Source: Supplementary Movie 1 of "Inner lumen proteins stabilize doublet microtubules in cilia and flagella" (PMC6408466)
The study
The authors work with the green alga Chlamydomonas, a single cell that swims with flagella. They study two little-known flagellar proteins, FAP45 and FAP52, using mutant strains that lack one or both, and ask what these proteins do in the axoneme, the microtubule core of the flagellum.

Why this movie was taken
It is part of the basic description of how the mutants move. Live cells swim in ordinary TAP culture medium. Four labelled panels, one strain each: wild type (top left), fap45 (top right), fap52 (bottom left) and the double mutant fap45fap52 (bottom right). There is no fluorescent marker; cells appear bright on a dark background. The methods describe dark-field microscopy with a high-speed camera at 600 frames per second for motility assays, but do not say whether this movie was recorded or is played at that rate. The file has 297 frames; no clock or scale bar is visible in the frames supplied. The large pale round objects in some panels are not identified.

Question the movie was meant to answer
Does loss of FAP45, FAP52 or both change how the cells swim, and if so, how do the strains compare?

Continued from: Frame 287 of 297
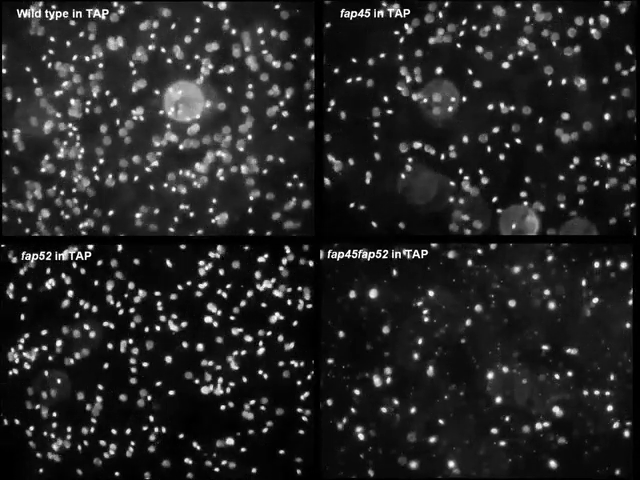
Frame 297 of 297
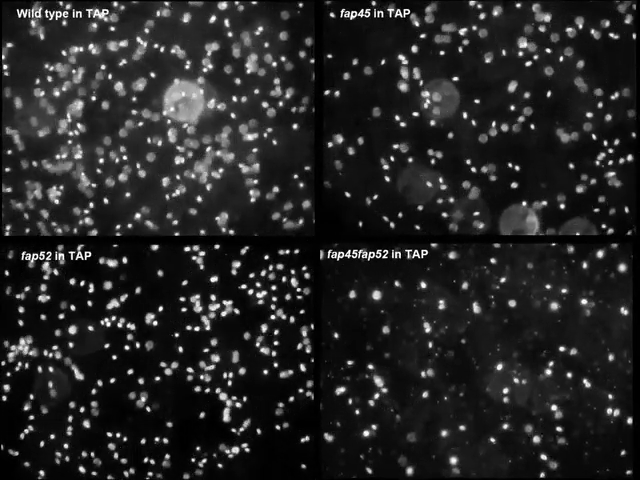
The fap45fap52 flagella end the movie as they worked throughout, propelling most bright cells steadily but more slowly than in the other strains. The typical double-mutant swimmer makes about 0.26 body lengths per frame in this interval, against 0.31 in wild type and 0.40 in each single mutant. The bright cell below the label shifts less than a body length, and several neighbours stay fixed. The short row beside the faint object opens out as its members swim on, and a loose arc of cells forms across the field, with movement in depth possible.

The fap52 swimmers build a long file that bends and breaks into knots, while a crowded edge group spreads into single cells around a still-fixed pale cell. Small wild-type and fap45 cells keep moving past stationary ones.

Either B-tubule protein alone therefore sustains swimming, and losing both slows it by roughly a quarter relative to wild type over the movie, provided the panels share frame rate and scale. Separating beat frequency from waveform needs resolved flagella.

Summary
Chlamydomonas swims by beating two flagella, in which dyneins slide doublet microtubules and the axoneme turns sliding into bends. FAP45 and FAP52 lie inside the doublets' B-tubules, away from the dyneins [PMC6994238]. At this scale viscosity stops an idle cell at once, so travel reports flagellar work.

All four strains swim throughout (frames 1–297). Followed frame to frame, the typical swimmer covers about 0.33 body lengths per frame in wild type, 0.40 in *fap45*, 0.38 in *fap52* and 0.24 in *fap45fap52*. The double mutant is slowest in every interval, without lasting decline. Most of its bright cells still cross several body lengths on straight courses; a minority creep. Still cells, probably stuck or not beating, make up a similar share in wild type, *fap45* and the double mutant but are rare in *fap52*. Rows and clumps in the double mutant form and dissolve as swimmers meet, often beside stationary cells (frames 187–231 and 243–266).

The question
Largely answered at the level of speed. Losing both proteins slows swimming by about a quarter relative to wild type and 35–40 per cent relative to the single mutants, without abolishing it or disturbing its direction. Losing either alone does not slow the cells here, which supports partial redundancy. The defect lies in swimmer speed, not in the proportion of still cells. The comparison assumes equal frame rate and magnification; similar body sizes and the absence of repeated frames within any panel support this. With cells about 10 µm long [PMC7617974], 600 frames per second would imply impossible speeds near 2 mm per second, so this movie was recorded far more slowly, probably near 30 frames per second. Wild-type cells are crowded and turn more, so the single mutants' apparent lead over wild type may not be a genetic effect; one field per strain cannot settle it. Flagella are not resolved here. In the companion high-speed movie both flagella of a double-mutant cell still beat, about once per 12 frames against 10–11 in one cell of each other strain, which hints at a slower beat but needs many cells. Weaker B-tubules [PMC6994238] or the reported loss of inner-arm dynein b [PMC7606486] are candidate causes.

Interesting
1. Double-mutant swimmers vary in speed more than *fap45* swimmers, which cluster tightly near 0.4 body lengths per frame. Axonemes might tolerate the loss of both proteins unequally, or accumulate damage with age. I am confident of the spread, not of its cause, since wild type also varies and some cells swim partly along the viewing axis. Three-dimensional tracking in synchronised cultures, followed by electron microscopy of doublets, would test this.

2. *fap45* and double-mutant cells swim straight, whereas wild-type and *fap52* cells wobble more and a few swim in tight loops. Losing FAP45 might alter the balance between the two flagella, or the samples might differ in light, age or density. Confidence is good for the paths and low for the explanation. Resolved waveforms of both flagella in matched cultures would test it.

3. Fine specks are most evident around double-mutant cells, and drift together slowly, as free particles carried by a weak flow. They could be shed flagellar fragments, but bacteria or debris are at least as likely, and background levels differ between panels. Confidence is low. Matched exposures, tubulin staining of the medium and flagella counts per cell would separate these.

